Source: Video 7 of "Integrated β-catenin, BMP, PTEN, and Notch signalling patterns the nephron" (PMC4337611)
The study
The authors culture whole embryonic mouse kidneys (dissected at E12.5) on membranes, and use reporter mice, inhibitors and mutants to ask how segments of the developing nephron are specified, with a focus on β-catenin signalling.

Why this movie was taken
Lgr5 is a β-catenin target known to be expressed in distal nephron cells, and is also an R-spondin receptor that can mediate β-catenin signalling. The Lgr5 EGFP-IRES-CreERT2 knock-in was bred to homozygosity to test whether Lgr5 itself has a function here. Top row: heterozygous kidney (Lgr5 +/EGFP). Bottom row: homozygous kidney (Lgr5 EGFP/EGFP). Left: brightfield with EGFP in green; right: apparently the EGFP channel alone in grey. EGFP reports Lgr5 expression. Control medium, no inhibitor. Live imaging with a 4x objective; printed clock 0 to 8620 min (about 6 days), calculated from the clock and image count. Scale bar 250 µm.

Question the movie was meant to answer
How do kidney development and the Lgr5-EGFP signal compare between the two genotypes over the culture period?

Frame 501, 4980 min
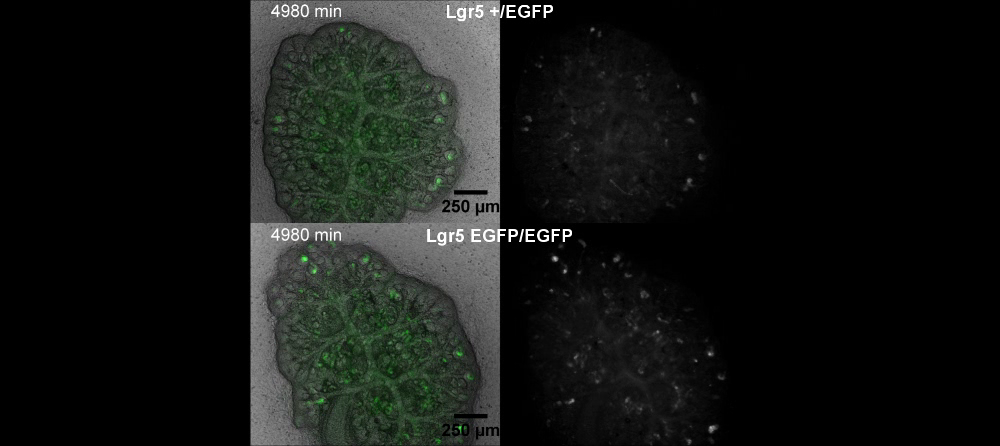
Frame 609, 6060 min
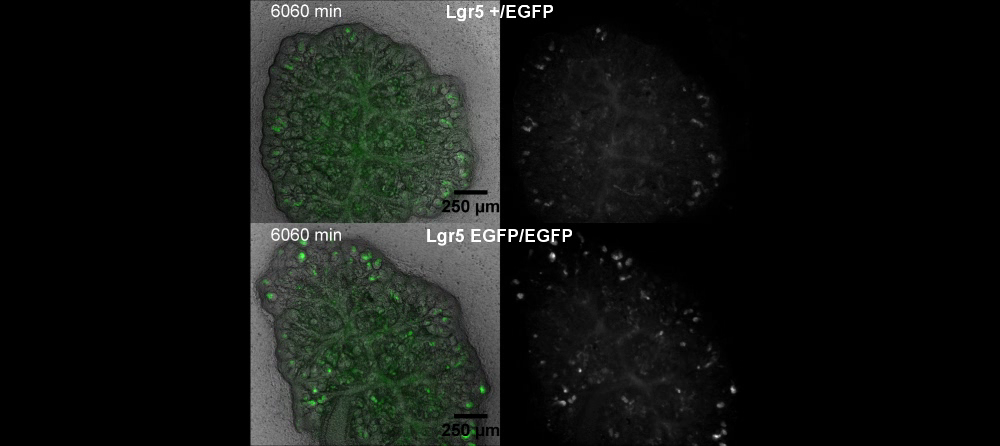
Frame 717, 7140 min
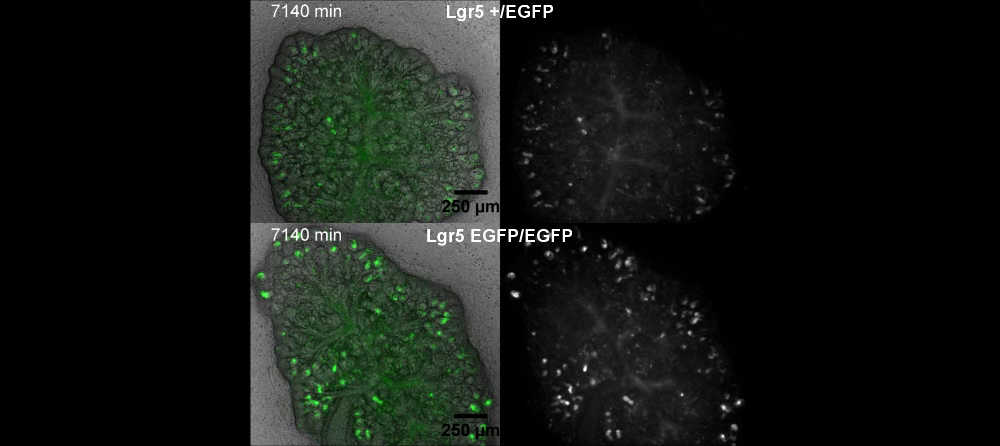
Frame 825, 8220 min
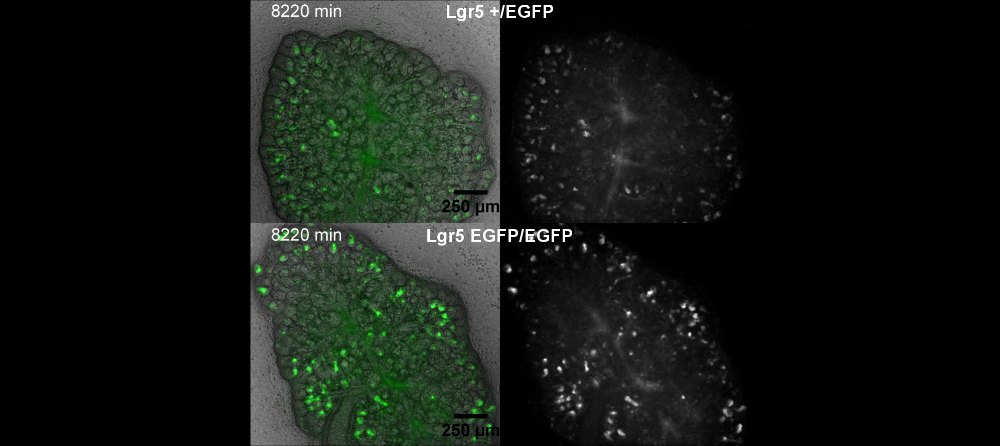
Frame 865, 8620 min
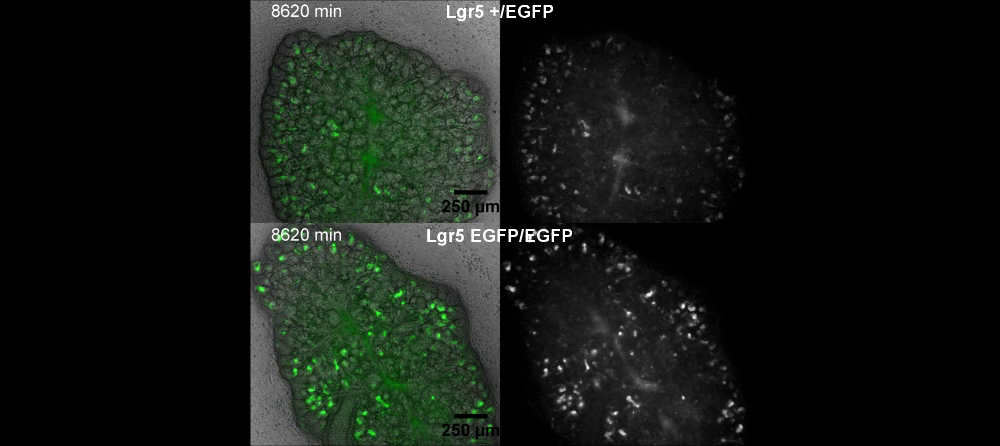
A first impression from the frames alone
Lgr5-EGFP comes on de novo deep in the explant, in a region where first-round nephrons had already dimmed. Seen: a compact pair of foci emerges from about 6350 min, brightens by 7140 min, broadens into caps and crescents, and one then fades. It lies among old coils, well inside the nephrogenic rim. Known: nephron progenitors normally sit at peripheral bud tips, so new renal vesicles are not expected here. Inference: either hidden tips facing up or down in the flattened explant still carry progenitors, or older tubule cells switch the β-catenin target back on. The rise, bend and fall favour new nephrons but do not settle it.

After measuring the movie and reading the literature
Late interior Lgr5 spots are probably new nephrons
Two new Lgr5-reporter spots do light up late in the middle of a cultured mouse kidney, but 19 such late interior spots were counted in the two kidneys shown, and since nephron progenitors cover the whole face of such explants at two days, ordinary new nephrons explain them best, though this was not tested directly.

The decisive tests, a progenitor or tip marker, a z-stack and a lineage label on these foci, cannot be run on this movie, so the cause stays inferred.

What is seen is real. Two Lgr5-EGFP foci appear well inside the heterozygous explant, left of the central duct. Traced back along tissue drift, one position is at background and the other at faint coil level until about frame 600; both stand out from frame 621, about 6180 min. One rises in 21 h and then loses over half its peak; the other rises in 34 h and stays bright. A first-round nephron lit and dimmed here earlier. Its remnant runs separately between the new foci, 25-30 µm from each, and stays dim. So the foci are not that remnant brightening, although they touch the same coil.

The pair is not exceptional. Of bright interior foci at frame 801, 5 of 5 in the heterozygote and 14 of 17 in the homozygote were absent or faint earlier; at the rim it was 27 of 31 and 46 of 50. The pair is 2 of 19.

The first reader's surprise came from placing progenitors only at the rim. In the paper's Six2-GFP control, progenitor caps cover the whole face: about 40% of the area at every depth at 2820 min. Control tips also lie across the interior in two other movies. In a top view, a deep position can be upper or lower cortex. Lgr5-EGFP marks the distal part of comma- and S-shaped bodies, and the faster focus rises about as fast as late rim foci (median 18.7 h, n=50).

Several things went against this reading. The second focus is slower than most rim foci. New deep foci start closer to old Lgr5 remnants than random deep points do: 21 against 36 µm, P=0.023, n=5; and 25 against 37 µm, P=0.013, n=14. An earlier, flawed filter gave no difference. New nephrons forming beside old ones would do the same, but so would re-expression. The Six2 evidence is one kidney and ends about 3400 min before onset. A thin-culture study by the same lab places progenitors only in the cortex.

I put ordinary later-round nephrons at about 77%, re-expression in old tubule at 15%, and movement into focus at 7%. The paper does not report the late foci in the passages and figures I read, but its data supply the likely explanation. What is left as new is only the late interior onset in two kidneys, so interest is low.

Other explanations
(a) Re-expression in older tubule cells: about 15%. For: the foci abut the old coil and seem to join it in a V at f605-639; deep new foci lie closer to remnants than chance in both kidneys; B's slow rise. Against: the tracked remnant itself stays dim; A's kinetics match rim foci. Lineage untested.
(b) Lit nephrons moving into focus: about 7%. For: wide-field 4x, thick explant. Against: the remnant between A and B does not brighten with them; A falls while B stays high. No z-stack, so not excluded.
(c) Scaling, splice or debris: about 1% for the pair. The glow along the central duct, dark in brightfield and bright in green, is probably debris or autofluorescence (inference) and was left out.

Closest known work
Nearest: PMC4337611 (source, opened): Six2+ caps over the face of the control explant to about 2 days; Lgr5 in distal young nephrons. Left as new: only the late (after ~6000 min) interior onset in this movie, which it does not describe.
PMC7228766 (passages opened): Lgr5 mRNA in ureteric tips and distal S-shaped bodies, absent from cap mesenchyme; fixed tissue, no time-lapse. It cites Barker 2012, which I did not find or read.
PMC5358112 (passages opened): Six2+ precursors and forming nephrons in flattened cultures at 7 days; no Lgr5, no depth analysis. It supports late nephrogenesis in culture generally.
PMC4299504 (passages opened): node retraction in long cultures; progenitors cortical in thin Sebinger culture. A caveat.
PMC6363379, PMC6281319, PMC5018081: abstracts only, progenitor movement and commitment. The search for Lgr5 re-expression in tubule found nothing relevant.

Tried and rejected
First backward tracker locked both foci onto the old remnant, a tracker jump shown by drift tracking and kymograph. First panel alignment failed, corrected to -251 px, r=0.93. The first automatic count (11 het and 24 hom late deep tracks) included duct glow and is superseded by a check. The first remnant-distance test dropped the pair itself through its glow filter; a check returned no output; a check is the corrected run. B's 39 h rise in a check included remnant signal; corrected to 34 h. Uniqueness of the pair: rejected. Video 6 as replicate: too short.

